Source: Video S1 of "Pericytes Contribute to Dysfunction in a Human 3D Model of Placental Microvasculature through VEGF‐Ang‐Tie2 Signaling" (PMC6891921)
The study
The authors grow microvessels in a fibrin gel inside a PDMS device from human umbilical vein endothelial cells (HUVEC), placental pericytes and lung fibroblasts, and test how the stromal cells affect vessel growth, barrier function and interaction with white blood cells.

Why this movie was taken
It is part of the neutrophil perfusion tests. A day-7 triculture was perfused with neutrophils (PMNs) freshly isolated from human blood, together with 10 kDa dextran. The text cites the video for untreated vessels; the file itself carries no treatment label. Red: HUVEC (tdTomato). Green: GFP pericytes. White: neutrophils (Cell Tracker Deep Red). Blue: dextran. Fibroblasts are present but unlabelled. Single panel, confocal; 5 frames. The methods give 5 time points at 2 min intervals, while the text says about 12 min; no clock is printed. Scale bar 200 µm.

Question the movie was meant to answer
Where are the neutrophils relative to the vessels after perfusion, and do they move or change position over the following minutes?

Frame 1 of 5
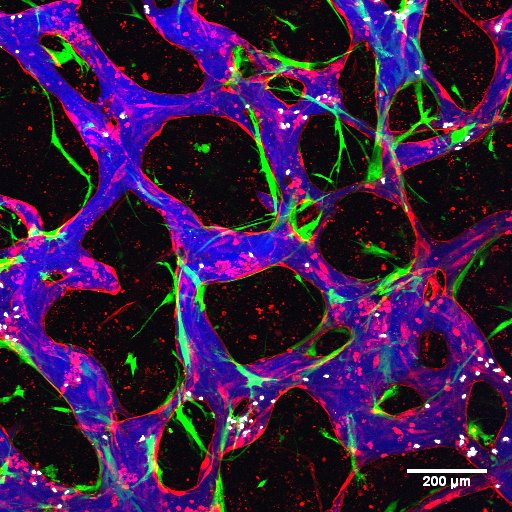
The tissue is a self-assembled capillary-like bed: HUVEC have joined into branching, fused tubes through fibrin, and placental pericytes lie along the tubes or stretch through the gel between them. Unlabelled fibroblasts presumably supply growth factors and matrix. The endothelium must carry fluid while limiting leakage and controlling leukocyte exit. In vivo, neutrophils are caught by selectins, arrest through integrins binding ICAM-1, crawl, and may then cross the wall; resting endothelium displays little of this adhesive machinery. The experiment asks whether freshly isolated neutrophils stay put, move along the vessels or leave them.

At this moment the network is open and perfused. Dextran fills most connected lumens and drops sharply at the HUVEC border, leaving the gel dark, so the wall is holding back even a 10 kDa tracer, at least at this display contrast. Nearly all neutrophils lie within vessel outlines, compact and rounded, with none clearly out in the gel. They are unevenly spread, gathering at branch points, along walls and in a few segments, such as around the small gel pillars in the lower right. That could reflect adhesion, but slow flow or trapping in narrow passages would probably look similar, and one image cannot separate lumenal cells from those lying above or beneath a tube.

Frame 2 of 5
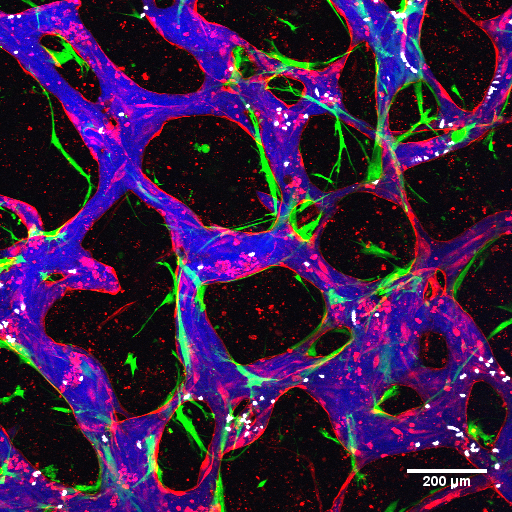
Two neutrophil behaviours now separate. Most cells hold their place to within about a cell diameter over the nominal 2 min, including those along the lower wall and around the gel pillar at lower right, so they are lodged, adherent or sitting in nearly still fluid. A minority travel: in the upper-right branches and at a few spots in the wide junction, neutrophils appear as streaks or rows of dashes several cell lengths long. These most likely record one cell caught at successive positions while the confocal stack was scanned, rather than stretched cells. The cluster by the pillar has also loosened, with a streak beside it where cells may have left.

The streaks follow the vessels, and several share one segment, which favours drift on residual flow, though fast crawling is not excluded. Two compact cells move more slowly. One advances about 19 µm into a narrow branch beside a pericyte. Another, near the top edge, has shifted about 16 µm from inside the vessel to straddle its border, touching the tip of a pericyte; it could be starting to leave, but depth is unresolved. Lumenal dextran is steady, and the gel brightens only faintly, mostly on the right, so the barrier has not opened abruptly. HUVEC and pericytes keep their shapes.

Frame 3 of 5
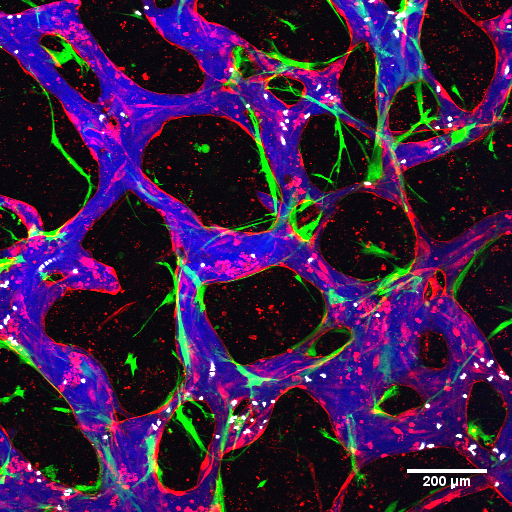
Neutrophil transport is patchy and intermittent, while most cells still hold their places. The moving cells of the upper-right branches have passed on or settled: their rows of dashes are gone, leaving a few compact cells, including two in the segment that held the longest row. Movement now shows on the left, where a dashed trail about 60 µm long curves past a small gel pillar inside the vessel, and in the central lower vessel, where closely stacked bars about 40 µm long lie along the axis. If the left trail is one cell recorded during a single scan of under 2 min, it exceeded about 30 µm/min, well above the roughly 10 µm/min of neutrophils crawling in inflamed mouse venules (PMC4007766), so weak residual flow is the likelier driver.

The cluster by the lower pillar has spread further, suggesting that some of its cells were only loosely held. The neutrophil in the narrow branch advances another 21 µm while staying compact, a pace that fits crawling or slow drift. The top-edge neutrophil has moved about 13 µm more and now lies outside the visible vessel outline, against the pericyte. It may have entered the gel along that pericyte, or may be passing above or below the tube. Most dextran stays inside, but the gel on the right continues to brighten slightly, so some tracer is reaching it.

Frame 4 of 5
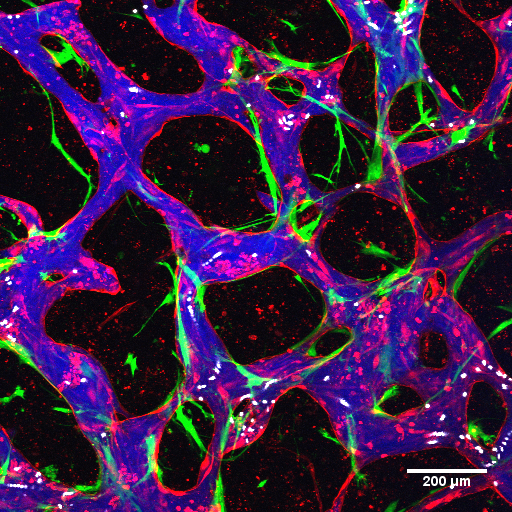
Neutrophil movement has picked up in many connected vessels at once, which points to a shift in residual flow more than to independent crawling. Streaks and dashed trails lie along the vessel axes in the central junction, the descending branch below it, the upper-right and lower-left vessels, and beside the lower-right pillar, while the left-hand trail has gone. Each trail probably records a drifting cell during scanning, though a file of cells is possible in places.

The neutrophil in the narrow branch covers about 25 µm more while staying compact, its third advance in the same direction and slightly faster than before. The pair at the lower wall has gone from its place, and two smeared cells lie nearby; if these are the same cells, they were at most weakly held. Other cells, including one at the neighbouring pillar's edge, still hold position, probably adherent or sheltered. The top-edge neutrophil shifts about 9 µm farther from the vessel, past the body of the pericyte, and is now rounded and separate from the wall in projection. Dextran in the lumens dims by a few per cent while the gel, mostly on the right, gains a little more. The HUVEC wall therefore still holds a steep step in dextran, but not a complete seal, unless tracer also enters from outside the field.

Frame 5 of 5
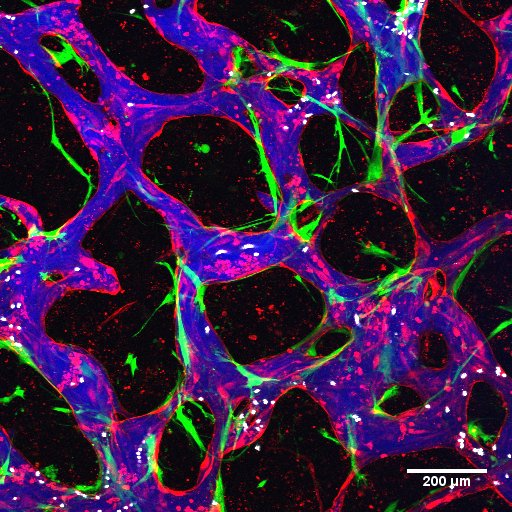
Residual flow seems to have shifted rather than stopped. The trails beside the lower-right pillar, along the nearby lower wall and down the central descending branch have gone, but two curved streaks mark the central junction, several rows of dashes cross the lower-left vessels, and a long dotted trail has appeared across the upper-right junction. Only about half of the places held by neutrophils in the previous frame still have one within 10 µm, compared with nearly three quarters over the first interval, so the population is redistributing at least as much as before. Beside the lower-right pillar, neutrophils sit in tight clumps, perhaps held by narrow passages, weak adhesion or contact with each other. One at the neighbouring pillar's edge still has not moved, making adhesion or shelter more plausible. The narrow-branch neutrophil slows to about 13 µm in this interval.

Two neutrophils now lie outside vessel outlines. The top-edge cell has slowed, moving about 6 µm farther out beside the pericyte. Another has appeared wholly beyond the wall of the lower central vessel, its centre about 20 µm past the dextran border; a cell just inside that wall earlier is a possible source. No crossing was captured and depth is unresolved. Dextran in the lumens dims again and the gel brightens, most toward the right edge, which suggests slow leakage or tracer arriving from beyond the field, without abrupt barrier failure.

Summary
HUVEC form a branched, perfused tube network with pericytes along and between the tubes, and neither cell type visibly rearranges. The wall keeps a steep step in 10 kDa dextran, but not a perfect seal: lumenal signal falls about 8% while the gel brightens steadily, slightly on the left and by nearly half toward the right edge. Taking the nominal 2 min interval (0–8 min; up to about 12 by the text), neutrophils begin inside vessel outlines, gathered at junctions and around gel pillars. At 2 min some appear as streaks or dashes in the upper-right branches, and at 4 min in left-hand and central lower vessels. At 6 min streaking spreads through many vessels; at 8 min it has relocated, to the central junction, lower-left vessels and upper-right junction. These trails probably record cells drifting on uneven residual flow.

Two compact cells move more slowly. One advances along a narrow branch in every interval, about 78 µm in total. Another, near the top edge, passes from inside the vessel border to outside it. Others hold position, probably adherent or sheltered.

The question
Most neutrophils remain within vessel outlines in all five frames, and many change position, mainly along the vessels. Only about 30% of the starting positions still have a neutrophil within 10 µm in every later frame; a cell at a lower-right pillar's edge is one that stays (frames 1–5). One neutrophil near the top edge moves from inside the outline to about 27 µm outside it (frames 1–5), and another lies beyond the lower central wall in frame 5. The movie therefore answers partly: location and redistribution are clear in projection, but crossing is unproven without depth, and drift cannot always be separated from crawling. It contains no stimulated vessels for comparison.

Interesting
The top-edge neutrophil moves a net 38 µm beside a pericyte, slowing from about 8 to 3 µm/min. In inflamed mouse venules, neutrophils travel along pericyte processes beneath the endothelium before leaving the wall (PMC9672103). This could be similar, or travel above or below the tube. I have high confidence in the path in projection and low confidence in crossing. Depth-resolved imaging with a junction or basement-membrane label, with and without pericytes, would test it.

The narrow-branch neutrophil covers 9–12 µm/min for three intervals, then about 7, while staying compact. Neutrophils crawling in inflamed mouse venules average about 10 µm/min, and blocking Mac-1 slows them (PMC4007766). Crawling is therefore plausible, although slow drift fits too; moderate confidence. Stopping flow, adding tracer beads, or blocking Mac-1 would distinguish them.

The gel gains dextran throughout, most toward the right edge, whereas the HUVEC and pericyte signals in the same gel do not rise. High confidence in the gain; low confidence in its source. Leakier vessels there, or tracer spreading from outside the field, would both fit. Imaging the neighbouring region, and a larger dextran beside this one, would separate them.

